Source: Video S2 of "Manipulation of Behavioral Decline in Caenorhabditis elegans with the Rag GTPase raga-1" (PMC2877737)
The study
The authors place single adult worms in liquid, which is enough to start swimming, film them at several ages, and use image analysis of the body midline to measure the timing and postures of swimming. They compare wild-type worms with animals in which the Rag GTPase gene raga-1, which acts in the TOR nutrient-sensing pathway, is altered.

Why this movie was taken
It is the wild-type (N2) example at day 16 of adulthood, to be set beside a day 1 wild-type adult and mutant animals. One worm is filmed in about 3 ml of liquid NGM buffer on a standard NGM plate. There is a single greyscale panel with no fluorescent marker; the worm is the dark, elongated object. Assay movies were recorded at 30 frames per second for 30 s; this file has 149 frames, so it is probably an excerpt of about 5 s, but its exact timing is not stated. No clock or scale bar is visible in the frames supplied.

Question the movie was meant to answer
How does a wild-type worm of this age swim, in the rate of its body bends, the postures it adopts and the coordination of its movement?

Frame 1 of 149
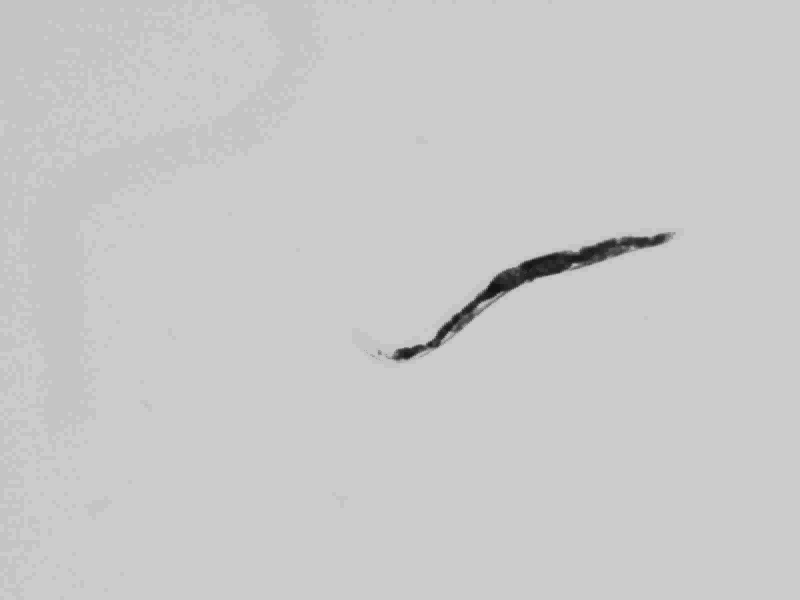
A swimming adult worm is a chain of neurons and muscle acting against a pressurised body. Motor neurons along the ventral cord, using acetylcholine to excite and GABA to inhibit, contract body-wall muscle on one side while relaxing the other. The elastic cuticle and internal pressure turn that alternation into dorsal and ventral bends. Stretch feedback helps pass each bend along the body. In water, which resists little, young adults typically thrash at about two cycles per second with a shallow C-shaped bend. The movie asks how much of that rate, posture and coordination survives at day 16, when other work finds transmitter release from motor neurons declining first and muscle later (PMC3895751).

Here the body holds a shallow S rather than a single C: the thick midbody bows one way, the clear end curls the other way by a similar amount, and only the half beyond the midbody is nearly straight. One still cannot separate a travelling wave from a fixed, poorly coordinated posture. The intestine, dense with gut granules, makes most of the contrast, and the paler strips beside it are probably gonad or body cavity. The curved end, clear beyond the gut, is probably the head with its transparent pharynx, though a tail is possible. Bend rate cannot yet be judged.

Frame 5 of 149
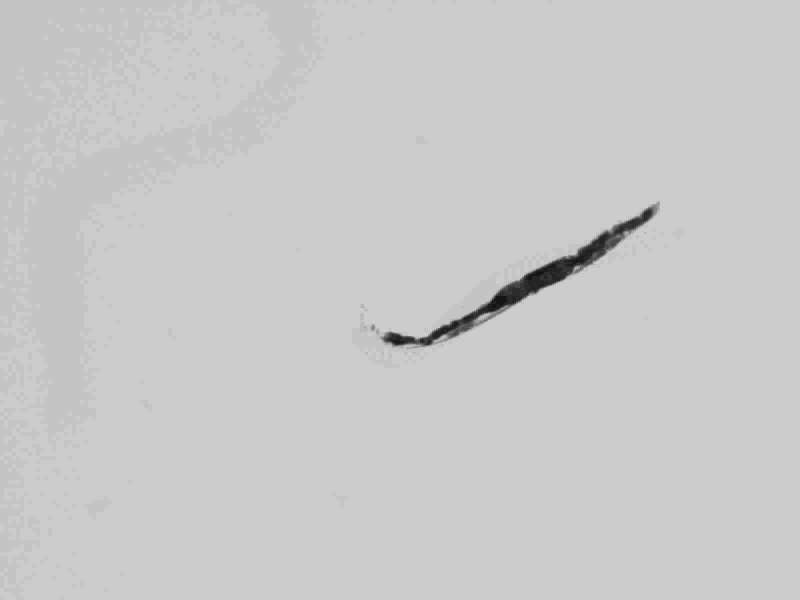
The worm is actively bending: it unwinds its S into a shallow, one-sided J, the start of a C-shaped swimming bend. The midbody's opposing curve flattens smoothly over four frame steps, about 0.13 s if the movie plays at recording rate. Meanwhile the clear end curls further and the opposite tip swings toward the same side. The middle shifts the other way, as expected in a free swimmer whose pushes on the water must nearly balance.

The simplest explanation is that midbody muscle on the inner side of the old curve relaxes while muscle across from it shortens, with elastic recoil of the cuticle probably helping. This steady, directed change rules out a fixed posture, so some neuromuscular drive survives at this age. Curvature remains concentrated near the clear end, and the midbody mostly straightens in place, so a bend travelling along the body is not yet established. Less than a full bend has passed, so the rate remains unknown.

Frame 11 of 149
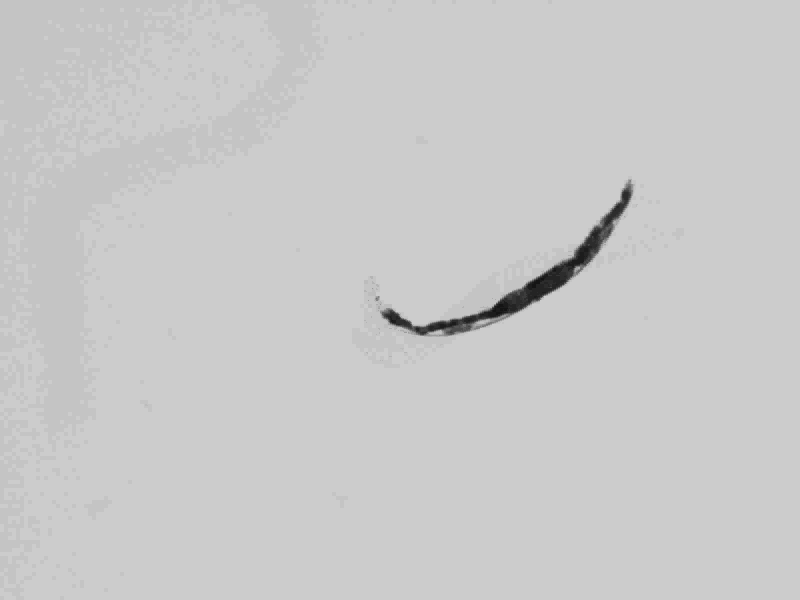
The worm completes a one-sided swimming bend, turning the J into a broad C. Muscle along the inner side of the curve is probably shortening over most of the body, with the opposite muscle inhibited by GABA neurons. The newest curvature arises in the half far from the clear end: that half was almost straight and now bends inward, while the thick midbody barely rotates. The bend near the clear end persists and shifts slightly toward the midbody. If that end is the head, this fits a wave spreading tailward with a long overlap. Near-simultaneous contraction with a lag remains possible.

Both tips move inward more slowly late in the interval, as expected near peak bend, when muscle force is balanced by stretched cuticle and fluid drag. They have swung the same way for ten frame steps, about 0.33 s at recording rate, already longer than a young adult's typical half-cycle of 0.25 s. That hints at slowing, but one stroke at uncertain playback speed cannot establish it.

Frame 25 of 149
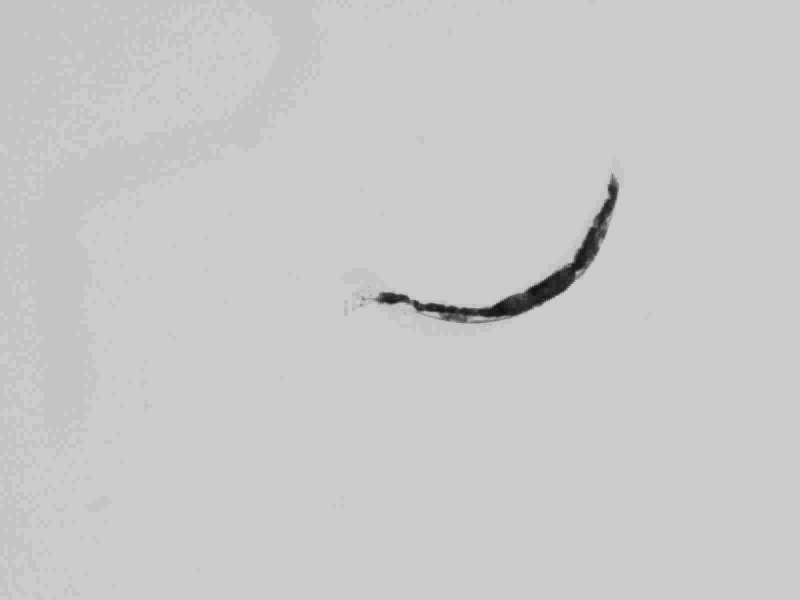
The worm now starts its return stroke at the clear end while the opposite half is still bent, so the two halves are out of phase. The clear end uncurls until it lies nearly in line with the adjoining gut. The far half flexes further, mostly early on, then holds while the clear end keeps opening. The strongest curvature has therefore shifted from near the clear end into and beyond the thick midbody, so frame 11 was not the peak for the whole body, as I implied.

This lag supports a travelling wave over simultaneous contraction, and makes the clear end more likely the head, since forward-swimming waves run tailward. Probably head muscle on the inner side is relaxing as its opposite shortens, helped by cuticle recoil, while posterior muscle stays active.

Coordination thus survives, but slowly: no full cycle has finished in 24 frame steps, about 0.8 s at recording rate, when a young adult would typically complete more than one.

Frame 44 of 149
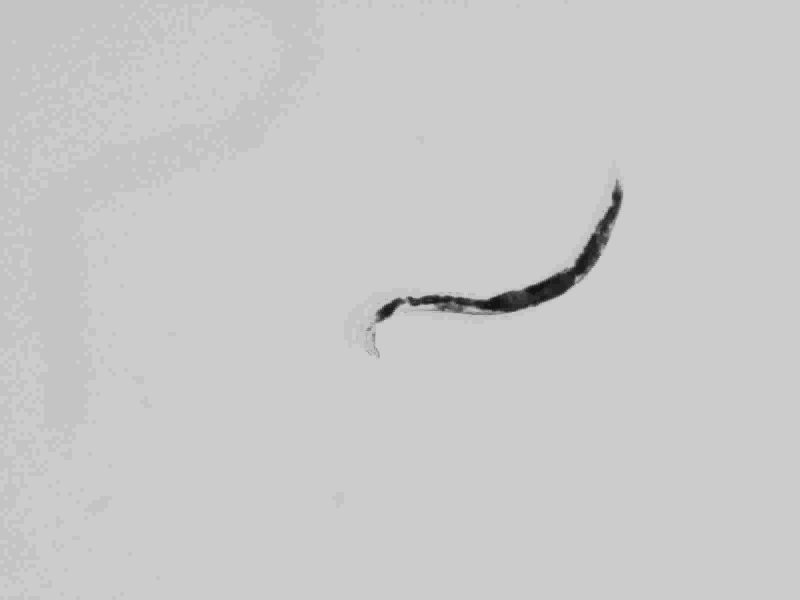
The worm carries the new bend past straight, so its front now curves opposite to its rear and the body forms an S. The clear end, probably the head, swings across and hooks the other way in the first six to ten frame steps, while the first dark gut stretch keeps turning after it more slowly. The gut behind straightens, so the crossover between opposite curves creeps back from the head, though it is still well ahead of the midbody. Muscle on the newly concave side of the head and neck is probably shortening, while its opposite is inhibited by GABA neurons.

The rear half keeps its old bend fully, if anything a few degrees tighter. Either the wave is passing backward slowly, or posterior muscle is being held active or is slow to relax; shape alone cannot separate these. The head needed about 15 frame steps, from its release near frame 16 to the opposite hook by frame 31, about 0.5 s at recording rate and twice a typical young half-cycle of 0.25 s. It has then held that side for another 13 steps while the rear has yet to answer. That strengthens the case for slowing, through both a slower stroke and a long hold.

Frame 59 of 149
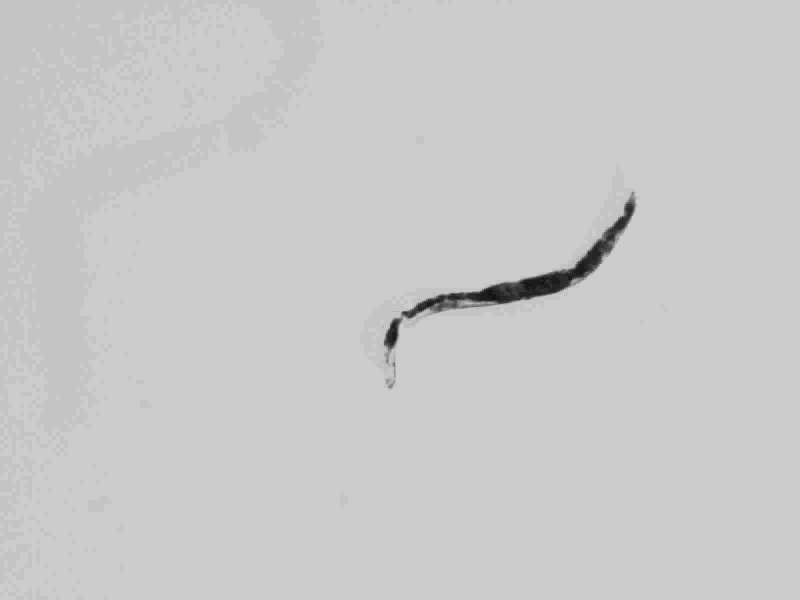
The worm passes both bends tailward, so the slow wave continues. The new bend deepens at the neck: its sharpest point shifts from the clear end to just behind the first dark stretch of gut, which rotates inward as the gut behind it joins the arch. The old bend leaves the midbody, which straightens, and what remains sits farther back as the rear tip swings steadily outward. This favours a passing wave over posterior muscle locked in contraction, one of the options at frame 44, although slow relaxation may still add to the delay.

Midbody muscle on the old inner side is probably relaxing while its opposite shortens. The clear tip curls briefly, then falls in line with the neck, which could be small head movements or the first sign of the next reversal.

The interval lasts about 0.5 s at recording rate, a typical young full cycle, yet the rear still has not reversed. Opposite bends therefore coexist as an S, instead of a young swimmer's simpler C.

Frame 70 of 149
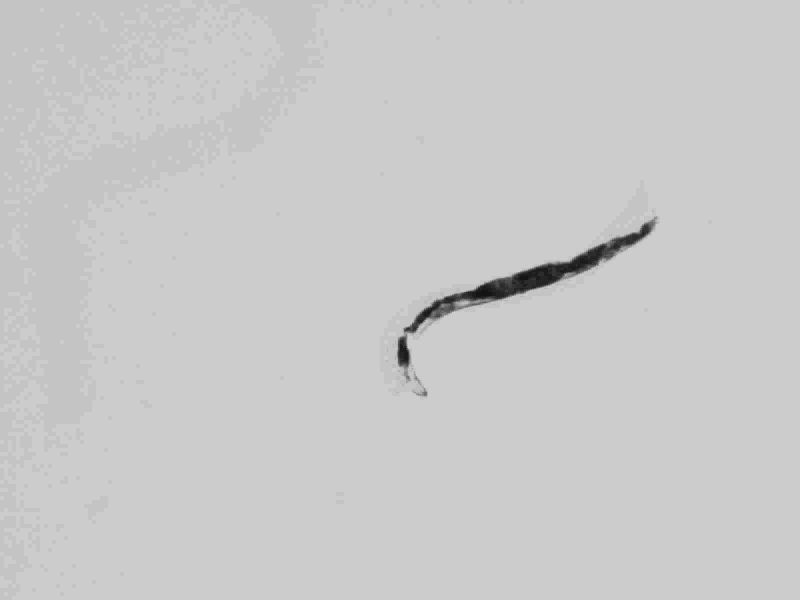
The worm completes most of the rear's unbending, so the old wave is leaving at the tail and the S gives way to a hook: a bent front followed by an almost straight rear. The rear tip swings outward until it lies nearly in line with the midbody, leaving only a slight curl at the very end. Cuticle recoil could do this as posterior muscle relaxes; only an overshoot into the opposite bend would show active contraction across from it.

The new bend widens from a kink behind the first dark gut stretch into a rounder arch over the anterior gut. The clear end hooks further into this same bend, then opens slightly, while the neck keeps its curve. This favours small, semi-independent head movements over the start of the reversal I suggested at frame 59.

The head has not returned to its frame 11 bend after 59 frame steps, about 2 s at recording rate, when a young adult would typically complete about four cycles.

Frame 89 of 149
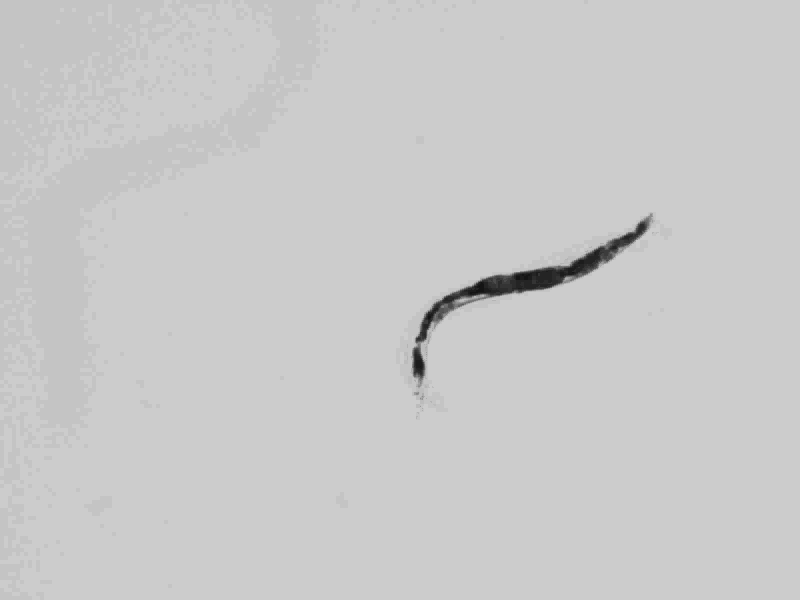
The worm's rear crosses slightly into the front's bend, then reverses and flexes back the old way, so the body becomes an S again. In the first half of the interval the tail swings about 10° past straight, the overshoot that frame 70 lacked, which suggests brief active contraction across from the old bend. It then swings back, and the rear third bends by over 20° where it joins the thick midbody. Because this moves away from straight, it probably needs muscle shortening and not just cuticle recoil.

Meanwhile the anterior bend deepens and creeps back along the anterior gut, so a slow tailward wave is still running there. It has not reached the thick midbody, which stays nearly straight, so it cannot have caused the tail's early overshoot. The old bend also did not simply leave at the tail, as I suggested at frame 70. Independent posterior activity or a brief bout of backward-type drive could explain this.

The head opens from its hook into line with the neck, perhaps beginning another reversal, though its faint outline makes the tip uncertain. The front still passes its bend backward, but the rear is out of step with it.

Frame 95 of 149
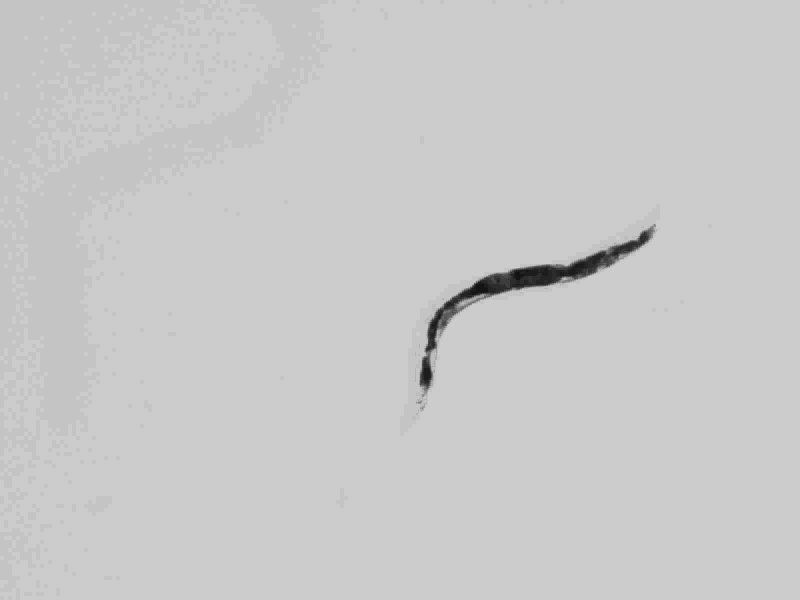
The worm begins another head reversal while its anterior bend spreads back into the thick midbody and its rear swings back toward straight. The clear tip, taken as the head, now angles past the line of the neck, away from the inside of the arch. This supports the reversal suspected at frame 89, although compression abruptly redraws the faint outline, so its onset cannot be timed. Bending beyond straight probably needs head muscle to shorten on the newly concave side.

Behind the head, the arch loosens at the neck and deepens farther back: the anterior gut turns by about 10°, and the thick midbody, almost straight at frame 89, starts to bow the same way by about 10° to 15°. This is what a tailward wave should do, so head-to-midbody coupling survives, though slowly. The rear tip moves slowly and steadily back, flattening its old curve slightly. Elastic recoil after a brief posterior contraction would suffice for that.

The head has still not regained its frame 11 bend after about 2.8 s at recording rate, reinforcing the case for slowing.

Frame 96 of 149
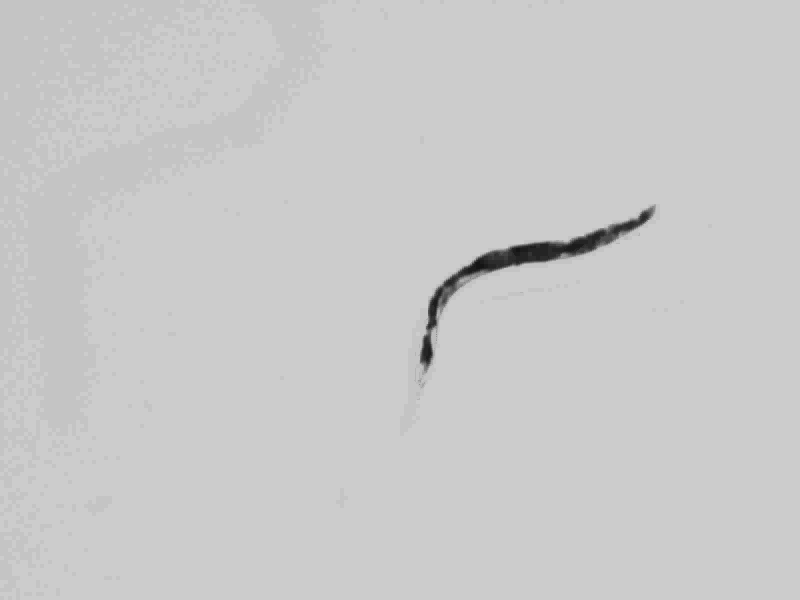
The worm makes no new swimming movement here: its whole body is displaced sideways in one frame step while its posture stays almost unchanged. Head, midbody and tail shift the same way by similar amounts, together about a sixteenth of a body length. The anterior arch, the outward-angled clear end and the slight rear curl all persist.

A worm this small has little inertia and is quickly stopped by viscous drag, so it cannot glide like this without bending against the water. Muscle is therefore an unlikely cause. The plate or camera was probably nudged, or the liquid carried the animal. The background marks stay put, but they may belong to the optics or the compression, so they do not decide between these. Dropped frames seem less likely, since the posture barely changes.

This jump should not be counted as a stroke or as propulsion. The suspected head reversal and the rear's return toward straight are neither strengthened nor weakened.

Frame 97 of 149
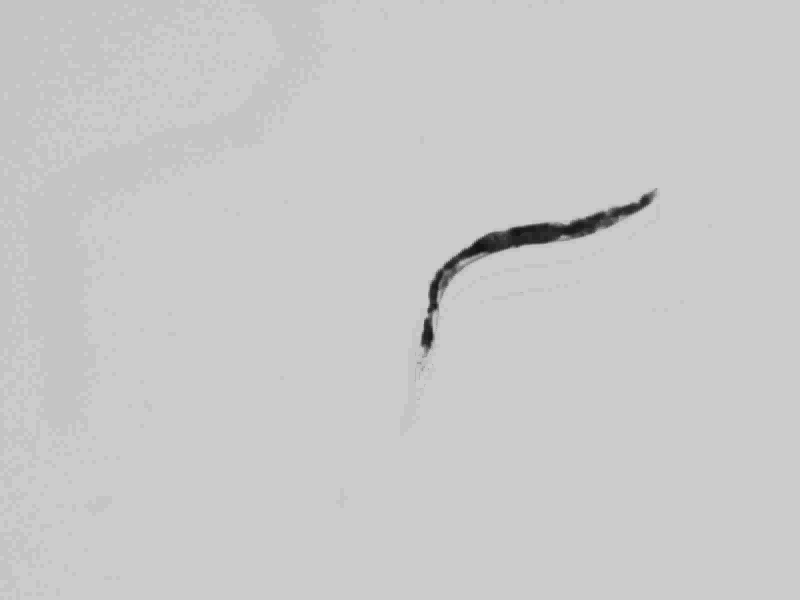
The worm again makes no visible swimming stroke: it is carried a second time in the same direction, holding its posture. Head end, midbody and tail tip shift together by about a twentieth of a body length, somewhat less than in the previous step. The anterior arch and slight rear curl are preserved.

This is about 1.6 body lengths per second at recording rate, several times faster than even young adults typically swim. The thick midbody and rear move almost broadside, where drag is greatest, so muscle is still an unlikely cause. The displacement is therefore not the one-step jump I described at frame 96, but spans at least two steps and may be slowing. A settling plate or camera, or a brief flow of liquid, would fit; neither can be singled out.

Compression breaks up the clear end's faint outline, so the suspected head reversal cannot be followed. Bend timing should be measured from body shape, not position, here.

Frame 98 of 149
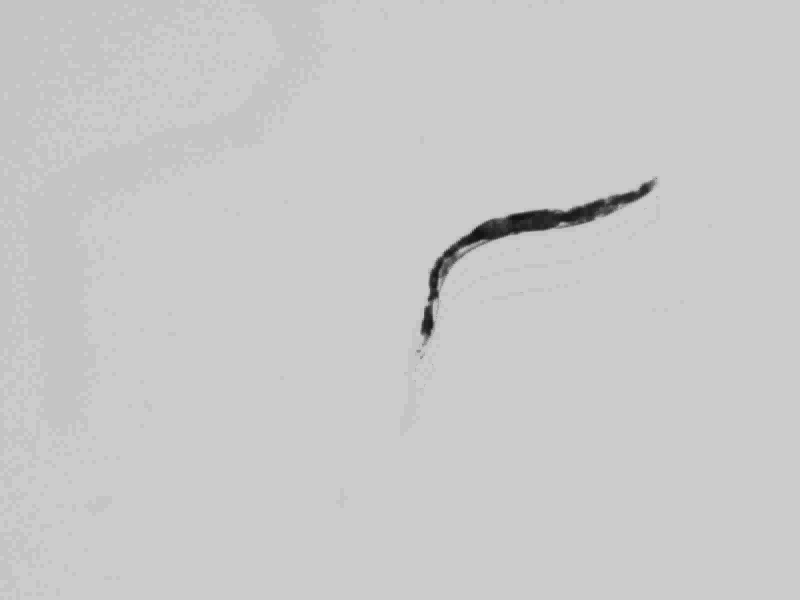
The worm still makes no visible swimming stroke: it is carried a third step the same way, and its anterior arch, gently bowed midbody and slight rear curl are all kept. The gut's front end, midbody and tail move together by roughly a thirtieth of a body length, against about a sixteenth and a twentieth before. This supports the slowing suspected at frame 97.

A body this thin should lose its own momentum to viscous drag within several milliseconds, less than one frame at recording rate. A slide that fades over three steps therefore probably tracks something outside the worm that is still moving, such as draining or sloshing liquid or a settling plate or camera. The held shape suggests steady muscle tone and cuticle stiffness, not relaxation or a new bend.

The faint trace ahead of the gut stays put while the gut moves, so it is probably partly leftover compression and should not be read as head bending.

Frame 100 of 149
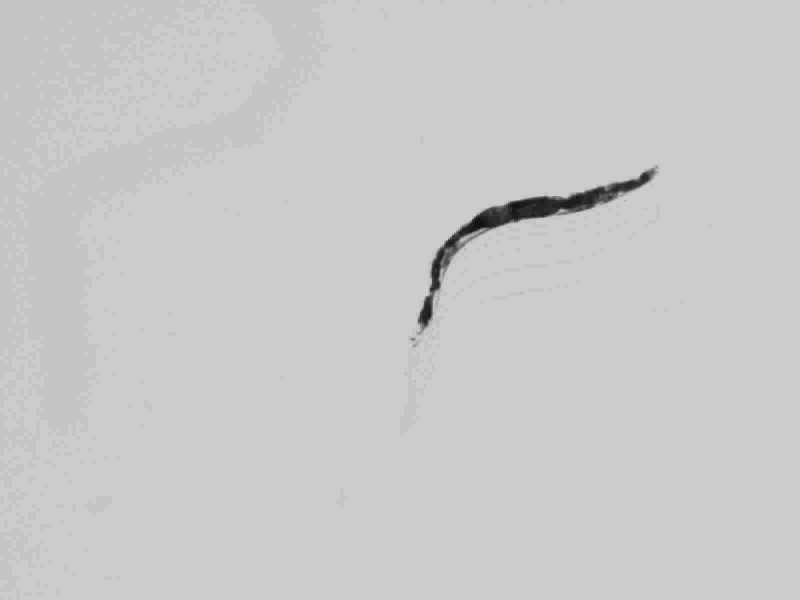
The worm resumes a small bend at its front while the passive slide fades. Between frames 98 and 100, the first dark stretch of gut tilts outward by several degrees where it meets the neck, away from the inside of the arch, and the dark specks just ahead of it swing the same way. The rest of the body moves almost as one, keeping its anterior arch and gently bowed midbody, so a uniform drift cannot explain the tilt.

This renews support for the head reversal suspected at frame 95. Muscle on the outer side of the neck is probably shortening as the opposite side relaxes, although elastic unbending could contribute. The change is local, so it does not yet show the new bend passing tailward.

The slide drops to roughly a sixtieth of a body length per step, continuing its decay. The faint trace ahead stays behind as the specks move off it, so it is probably compression residue and not the head; the true tip remains unclear.

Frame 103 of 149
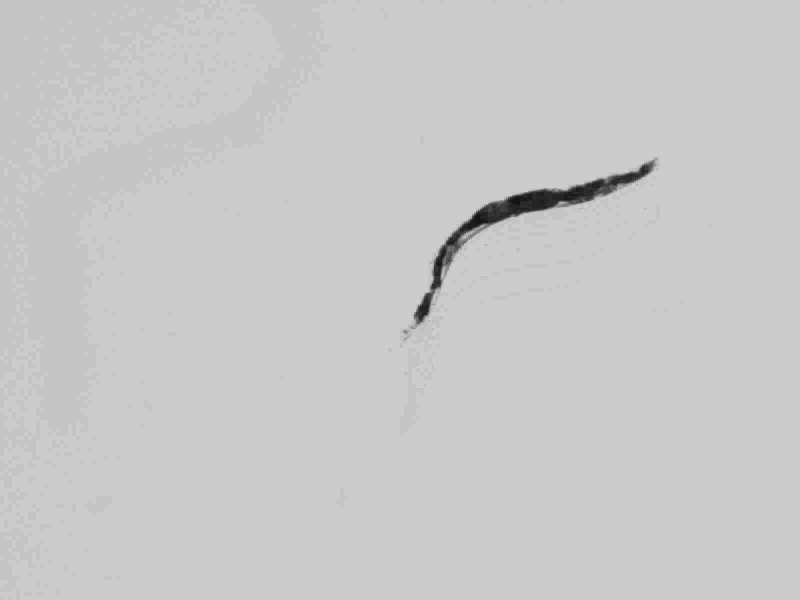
The worm deepens the counter-bend at its front, so the head reversal now looks like active bending. The first dark stretch of gut tilts outward by about another 10° where it meets the gut behind, and the specks ahead swing further the same way. A new faint speck lies beyond them on roughly the same slanted line, suggesting that the nearly invisible head also points outward, although its tip remains unseen.

This stretch is turning beyond straight, opposite to the anterior arch. Elastic recoil alone, which I allowed at frame 100, is therefore less likely than shortening of muscle on the outer side of the neck, with the opposite muscle probably inhibited.

The anterior arch, midbody and rear keep their shape, so the bend has not visibly passed tailward. The slide has faded to under about a hundredth of a body length per step, making passive distortion of the front a weaker explanation.

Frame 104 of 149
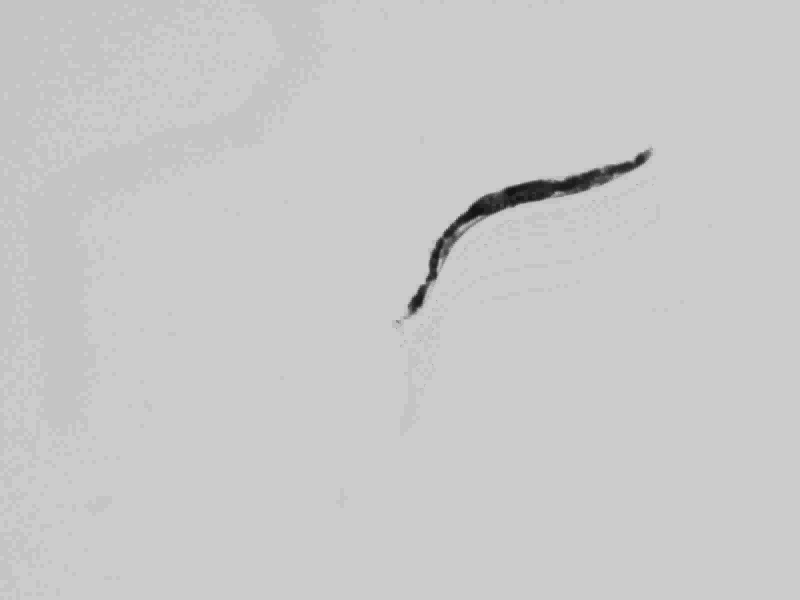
The worm is carried along again without a visible swimming stroke: after nearly stopping, the whole body slides about a thirtieth of a body length in one step, broadside toward the outer side of its arch. Gut front, midbody and tail tip move by similar amounts, while the arch, now including a gently bowed midbody, and the slight rear curl hold.

No muscle contraction visible here could propel the body sideways this fast, so an outside movement of liquid, plate or camera has probably resumed. The earlier fading was therefore not the end of one settling push, as I took it to be; repeated nudges or uneven flow fit better.

The head-end counter-bend persists. The first dark stretch of gut and the specks ahead keep their outward slant, shifting outward perhaps slightly more than the rest, but too little to establish further bending in one step. Muscle on the outer side of the neck is probably still active, with no sign yet of the new bend passing tailward.

